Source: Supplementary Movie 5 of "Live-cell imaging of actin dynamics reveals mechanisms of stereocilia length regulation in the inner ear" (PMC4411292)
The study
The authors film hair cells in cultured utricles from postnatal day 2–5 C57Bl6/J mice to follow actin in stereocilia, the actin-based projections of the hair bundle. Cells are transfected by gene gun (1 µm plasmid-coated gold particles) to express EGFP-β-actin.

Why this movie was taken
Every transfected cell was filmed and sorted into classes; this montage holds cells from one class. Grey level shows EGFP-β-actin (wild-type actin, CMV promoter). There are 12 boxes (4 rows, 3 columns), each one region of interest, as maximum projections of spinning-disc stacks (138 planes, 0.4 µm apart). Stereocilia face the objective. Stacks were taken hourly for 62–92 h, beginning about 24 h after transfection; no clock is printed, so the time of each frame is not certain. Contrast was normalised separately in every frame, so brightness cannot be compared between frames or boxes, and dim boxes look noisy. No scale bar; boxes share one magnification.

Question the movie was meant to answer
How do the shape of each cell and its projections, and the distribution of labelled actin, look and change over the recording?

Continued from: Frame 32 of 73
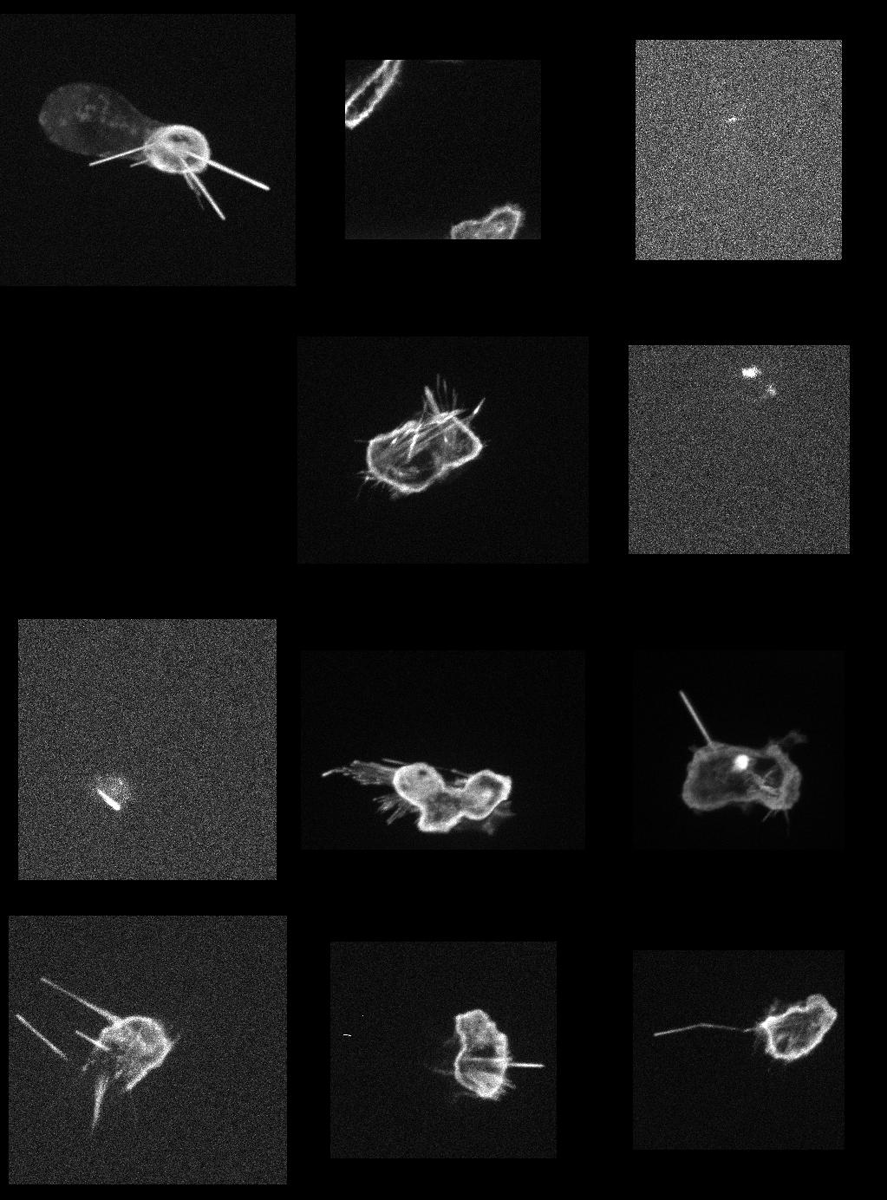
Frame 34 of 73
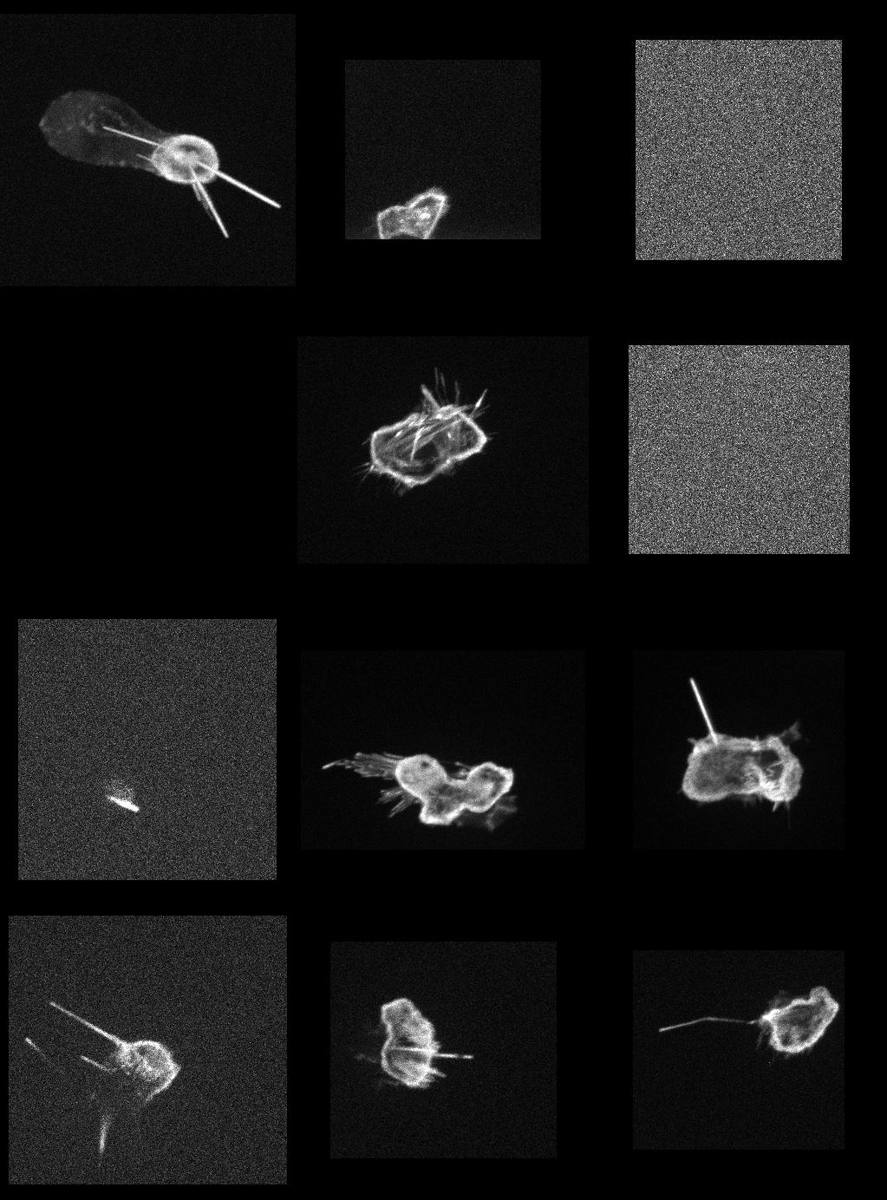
The rod-and-knob cell loses its dense actin body within two intervals: the rounded mass becomes a small spot, then vanishes, while the cortex and rod remain clear. Because an end-on structure should still be bright in a maximum projection, disassembly or shedding now seems likelier than the turning I suggested earlier. The cortex's apparent brightening may only reflect renormalised contrast. The rod swings a little further and keeps its length.

In the top-left cell, one projection swings past its base from one side of the soma to lie across it, while the other main projections hold their angles, so it is hinged independently and its core remains stiff.

The bottom-left cell shows less and less of its lower side. Its apparently separated projection dwindles to a short, faint segment and its lower wedge narrows to a remnant away from the apex. Disassembly is possible, but bases and lower margin fade together while the outer ends remain, which fits that side lying below the imaged depth. The second-row right-hand cell's fragments and the top-right speck disappear within about an interval of each other, leaving both cells' fates unresolved.

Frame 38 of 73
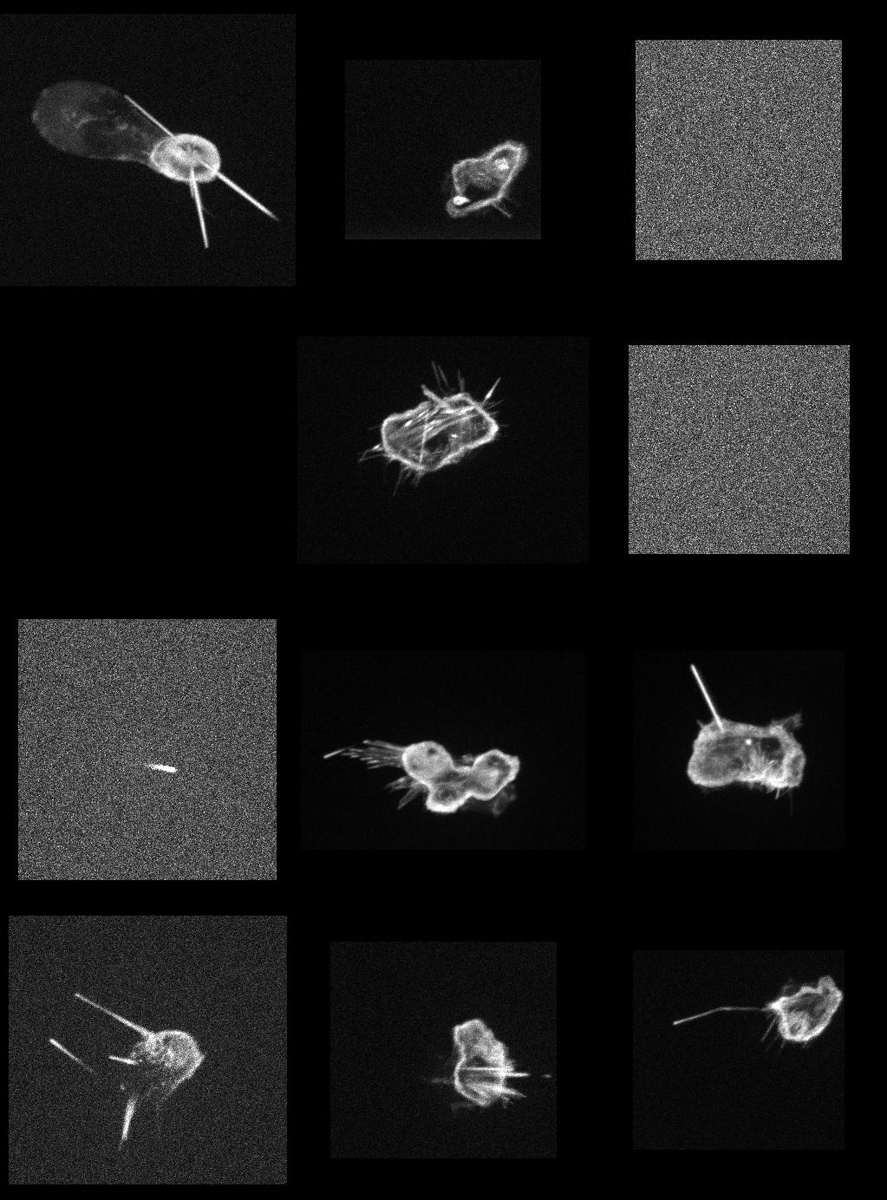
Stiff actin cores are outlasting the order of their bundles. In the third-row spot cell, the faint apex is lost within about three frames, while the rod persists, turning toward horizontal. Because noise rises in this box, total signal is probably falling; the cell may be dying or sinking below the imaged depth.

The top-left cell's projection over the soma keeps swinging, and now its lower pair also swings and closes up, while the longest one changes little. The projections therefore still hinge separately.

In the bottom-left cell, the detached-looking segment and lower remnant become clearer again, so their actin had been hidden by depth or tilt rather than disassembled. Several strands crossing the bottom-middle apex also become clearer, supporting folding over loss. The bottom-right cell gains short parallel spikes along one margin beside its long, gently bent projection.

The rod-and-knob cell's rod stops steepening, and a small actin spot reappears in one lobe, so its dense body may not have been lost completely, although a new aggregate is possible.

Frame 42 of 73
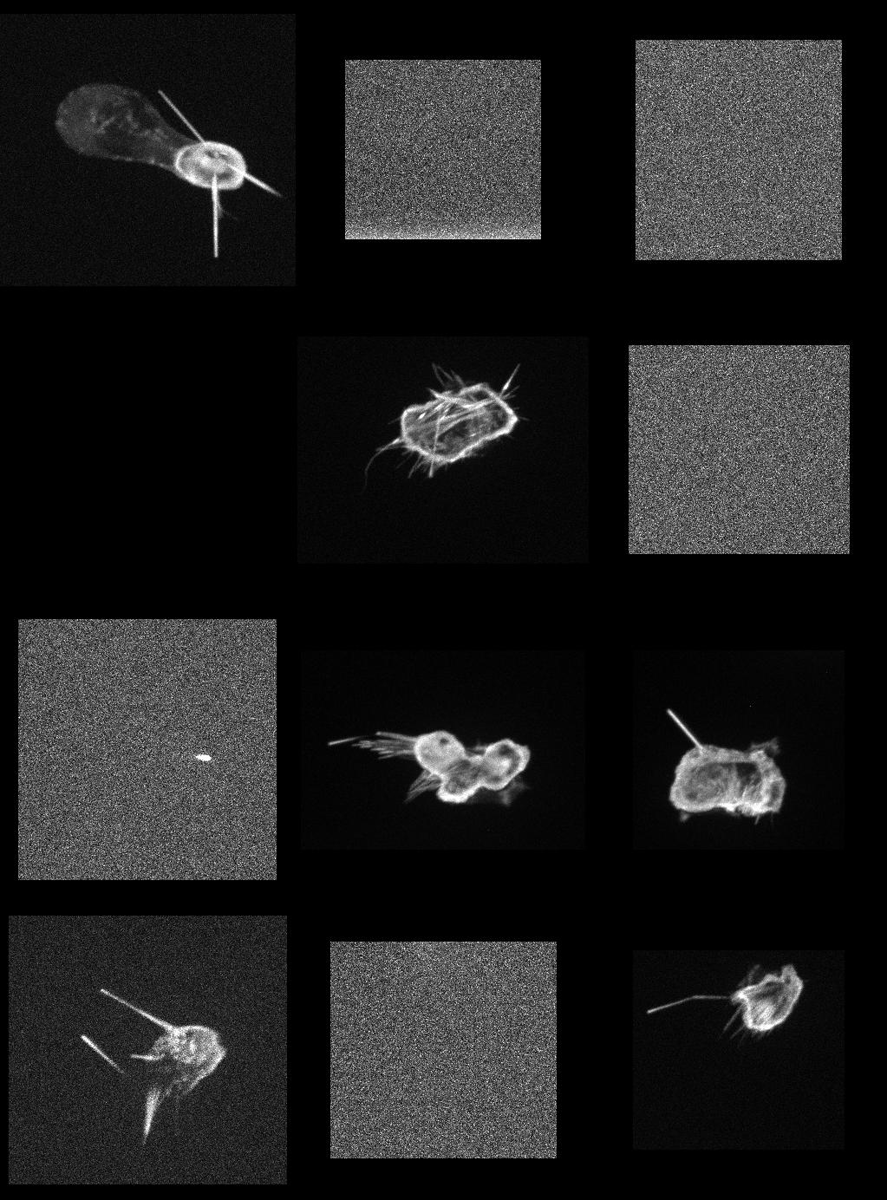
The surviving hair cells keep changing the direction of individual projections, and one begins to shorten. In the rod-and-knob cell, the rod loses about a quarter of its visible length over the last two intervals while its base stays put, and it leans outward at the end. Earlier swings left its length unchanged, and tipping upright should have concentrated its label. Instead the rod grows no brighter relative to the cell, so loss from its tip is at least as likely as tilt. The cell's small actin spot fades within about two frames, so the dense body's return was brief.

In the second-row middle cell, the kinked projection's shaft has leaned over until it lies obliquely across the apical margin, and one lower projection becomes a long, curved strand, probably by bending or elongating. The bottom-right cell's parallel spikes lengthen in line with strands across its apex. The third-row spot cell's rod shrinks to a short bar, through tilting or loss.

The top-middle and bottom-middle cells vanish. Both are cut off from the same side, and the bottom-middle cell's projection is the last part visible, so leaving the imaged volume explains this better than death. The top-left cell's longest projection is probably also clipped as the cell drifts, while its lower projection swings independently. The bottom-left projections persist.

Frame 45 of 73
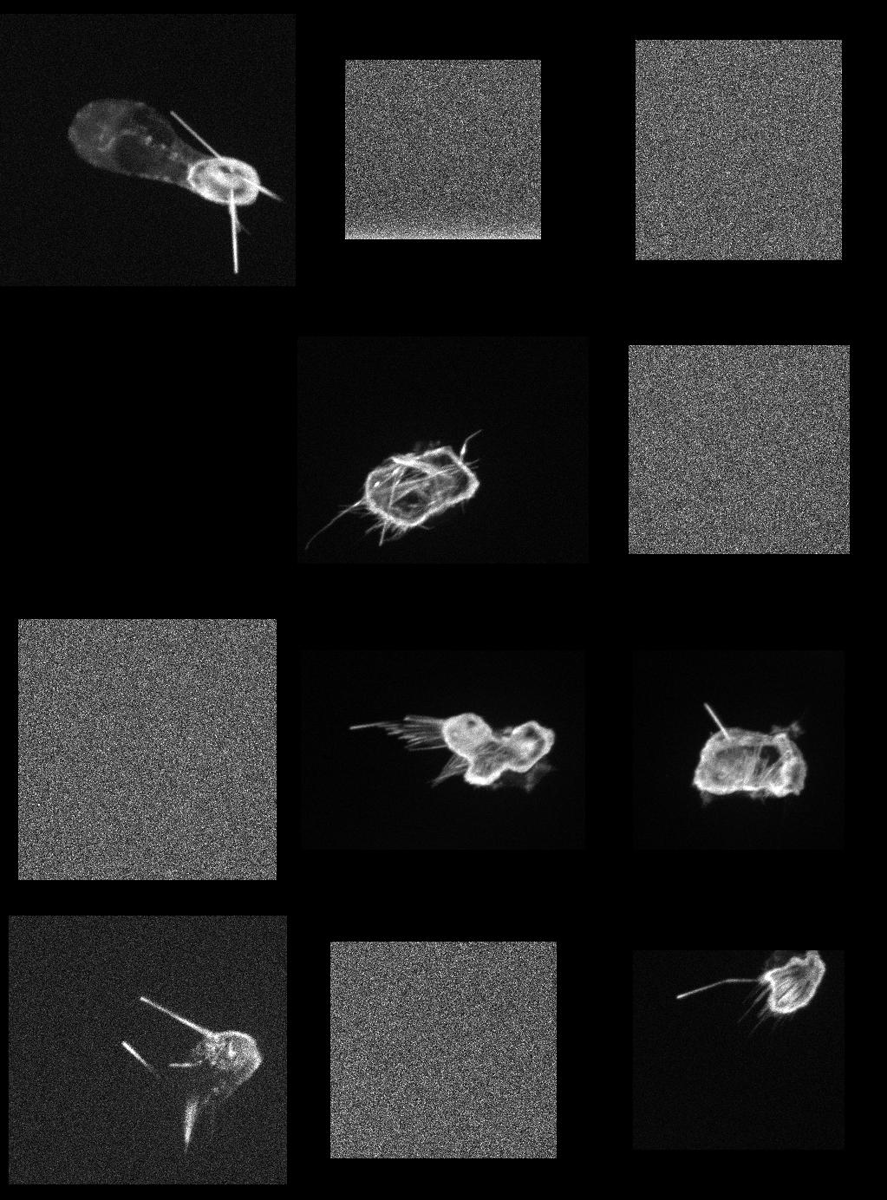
The rod-and-knob cell is probably losing its rod. The rod's visible length falls by more than a third over three intervals while its base keeps its place, and it becomes dimmer relative to the cell body. A rod tipping toward the objective should look brighter as it foreshortens, so shortening by loss of labelled actin now fits better than tilt, although part could be slipping out of depth. In the same cell, parallel strands sharpen across the waist and the actin-poor gap becomes a compact, rounded patch, suggesting that the apical meshwork is being gathered into bundles.

In the second-row middle cell, an actin-poor patch lies beneath the crossing strands without clear growth. The kinked projection's shaft folds flat over the apex, the curved lower strand straightens and the projection at the opposite end becomes bent, favouring flexible projections over elongation. Both cortices remain continuous.

The third-row left cell's remaining bar swings abruptly, then vanishes. Per-frame normalisation would probably have kept even a weak bar visible, so it has detached, broken down or left the imaged volume.

The bottom-left cell's apparently separated projection travels with its apex, implying that it is still tethered through a hidden base.

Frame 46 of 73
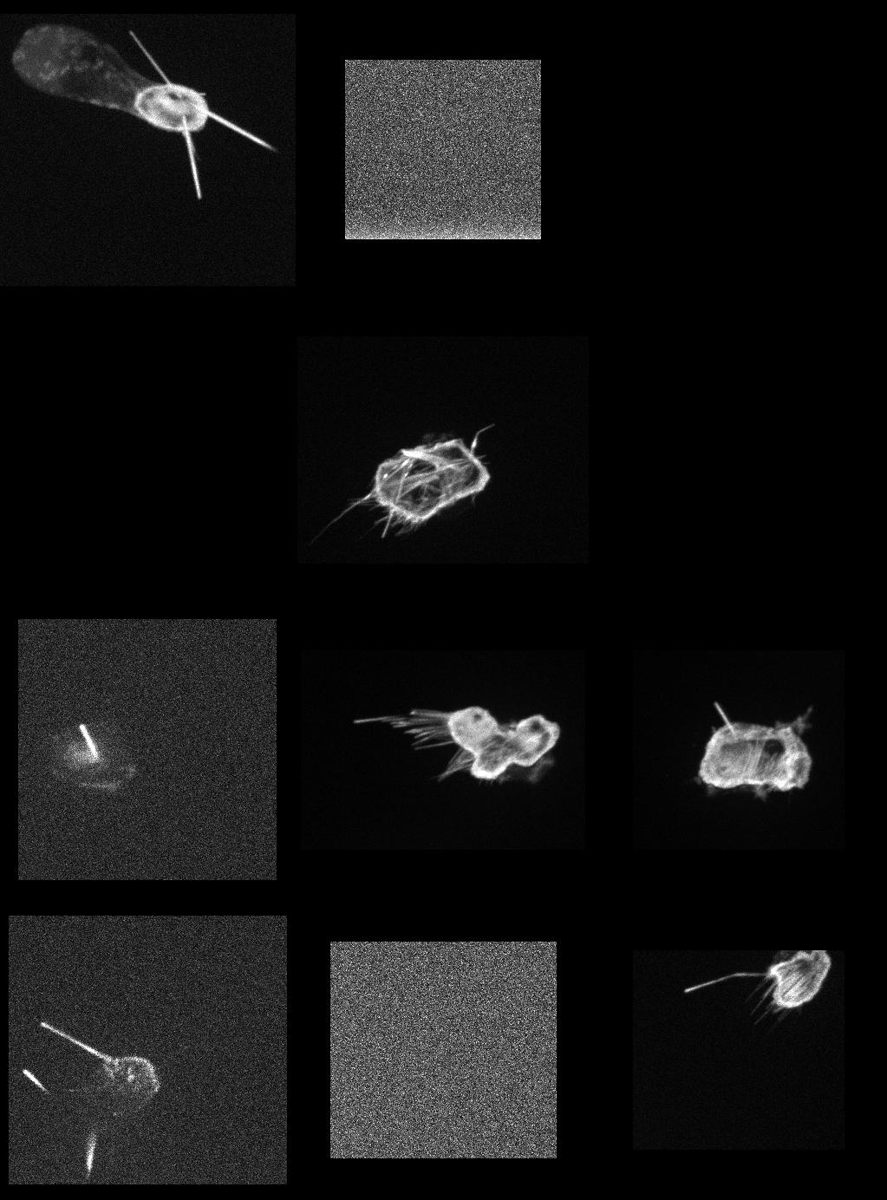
The third-row left cell has not lost its last projection. A short, thick bar returns beside a faint patch and an arc of apical actin, all within one interval, so the detachment or breakdown I offered last time now looks wrong. The cell had probably left the imaged volume, and its actin core and part of its apex survived.

The bottom-left cell shifts as a unit: its apparently separated segment and lower wedge keep nearly the same positions relative to the apex. A faint trace now runs from the segment toward the apex, strengthening the case for a tether, although the weak inner stretch could be dim or out of depth.

The top-left cell's longest projection reappears at full length as the cell moves back into its field, confirming clipping rather than shortening. In the second-row middle cell, fine strands now cross the actin-poor patch, so it is not an empty hole, and the formerly kinked projection's shaft lies flat across the apex. The rod-and-knob cell's rod shortens further, with no bright end-on spot.

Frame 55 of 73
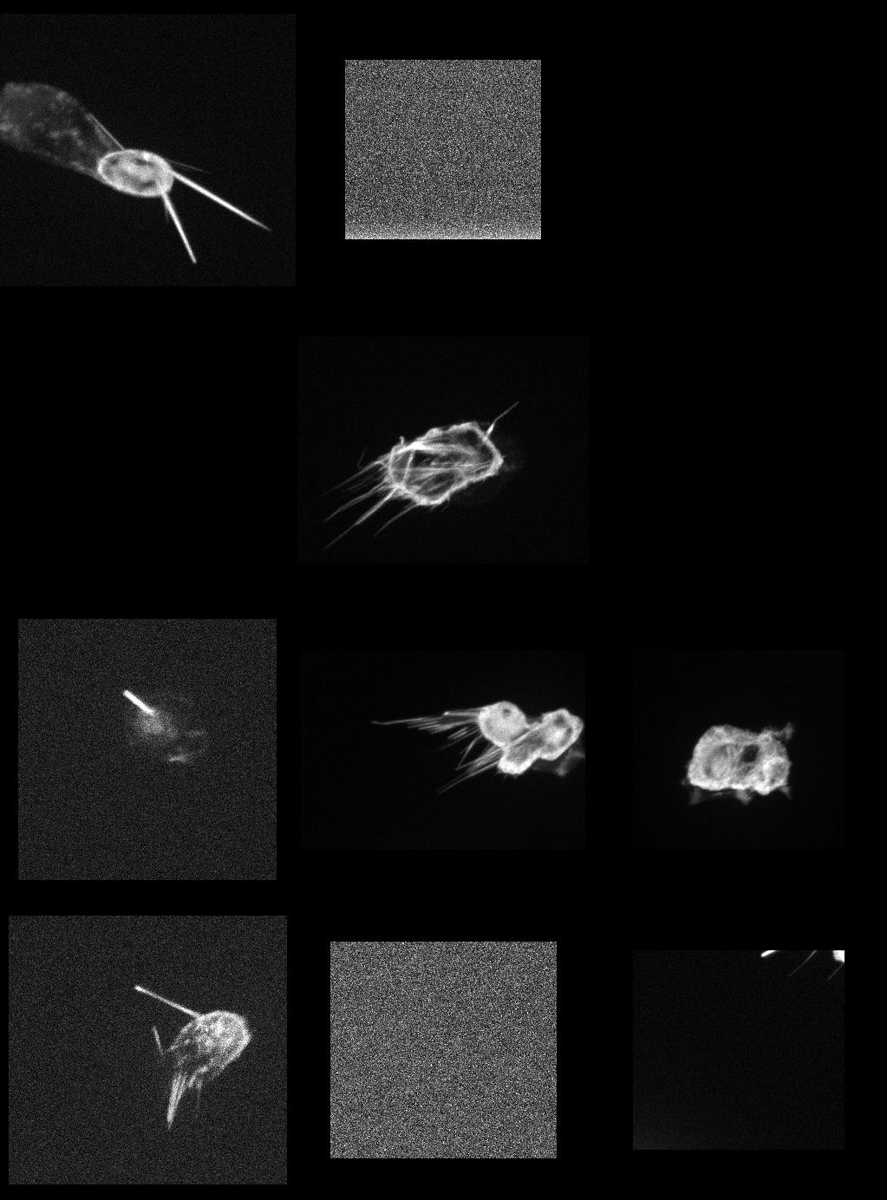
The rod-and-knob cell is probably resorbing its last prominent projection. Its rod, already less than half its former length, shortens to a stub and is gone about two frames before the end. It falls to roughly the brightness of the cell body as it shrinks, whereas simple uprighting should have left a bright end-on spot. Part-way through, the cortex at its base thins to a dark notch and the remnant looks detached, so shedding of the last piece, or folding against the cortex, remains possible. The same cell puts out short pointed processes along its lower margin, suggesting that its cortical actin is still active, and its actin-poor hole persists.

The bottom-left cell supports the hidden-base explanation: its lower wedge now joins a broader, more fully visible apex through continuous strands. The separated segment lies closer and looks shorter, probably because the cell has tilted or risen.

The second-row middle cell fans several long strands from one end, and the third-row middle cell's lower fan reaches clearly further out, each through outward swinging or growth. The top-left lower projection swings sideways and partly back, still stiff. The bottom-right cell drifts out of its field.

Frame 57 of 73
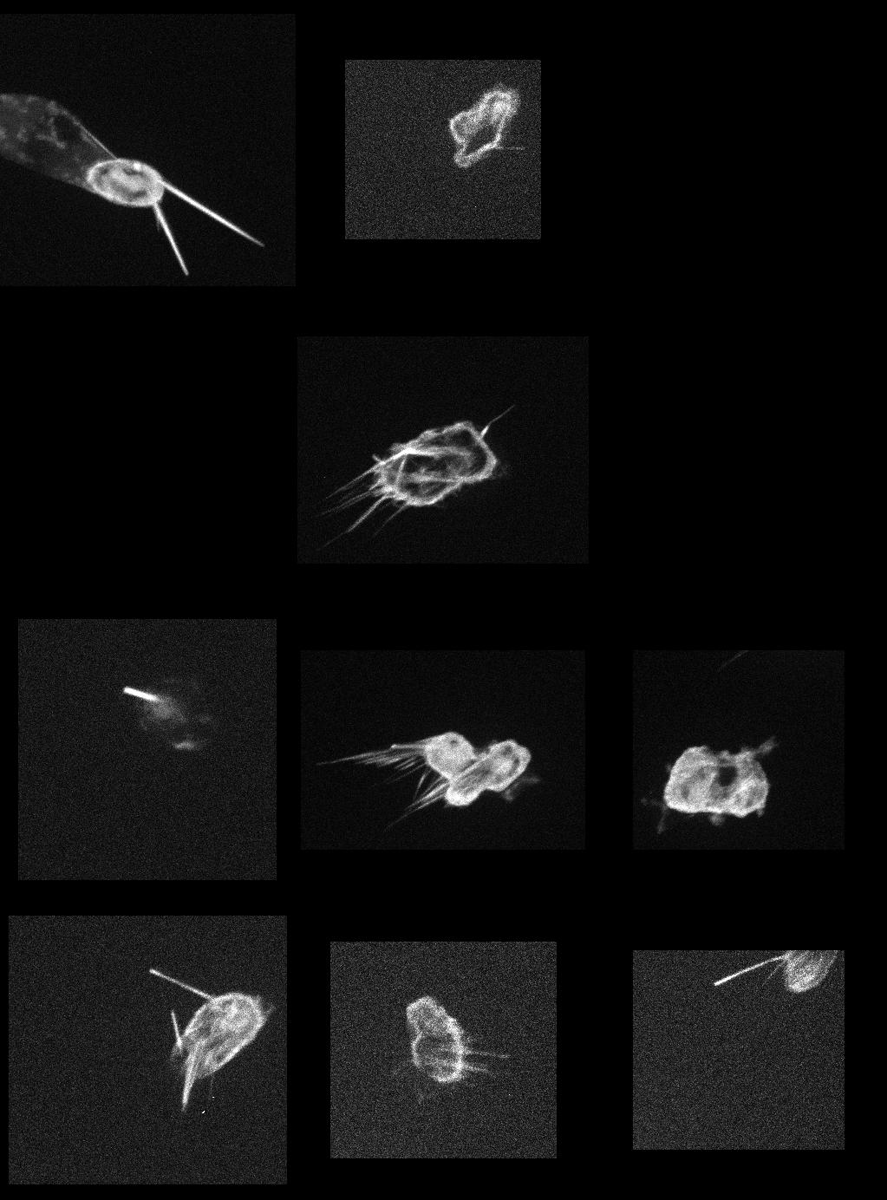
Two hair cells that had disappeared were still intact, so leaving the imaged volume, not death, explains their absence. The top-middle and bottom-middle cells return together within one interval as other cells shift in their fields, and the bottom-right cell partly re-enters too. The same explanation gains weight for the two right-hand cells lost earlier in a similar order, although those have not returned. The bottom-middle cell has kept its notched cortex and several roughly parallel strands, which run across the apex and out past its edge. These cores therefore probably survived, as my folding interpretation predicted, though some could be newly grown. The bottom-right cell's long projection is brightest toward its tip, consistent with distal actin incorporation, but a single hidden stretch cannot show growth.

In the bottom-left cell, the base of the apparently separated segment now nearly meets the apical margin, further support for a hidden attachment. The rod-and-knob cell's rod does not return with the others, which favours resorption or shedding, while its short marginal processes extend and its hole stays open. The third-row left rod tilts slightly toward horizontal; the top-left projections keep their arrangement.

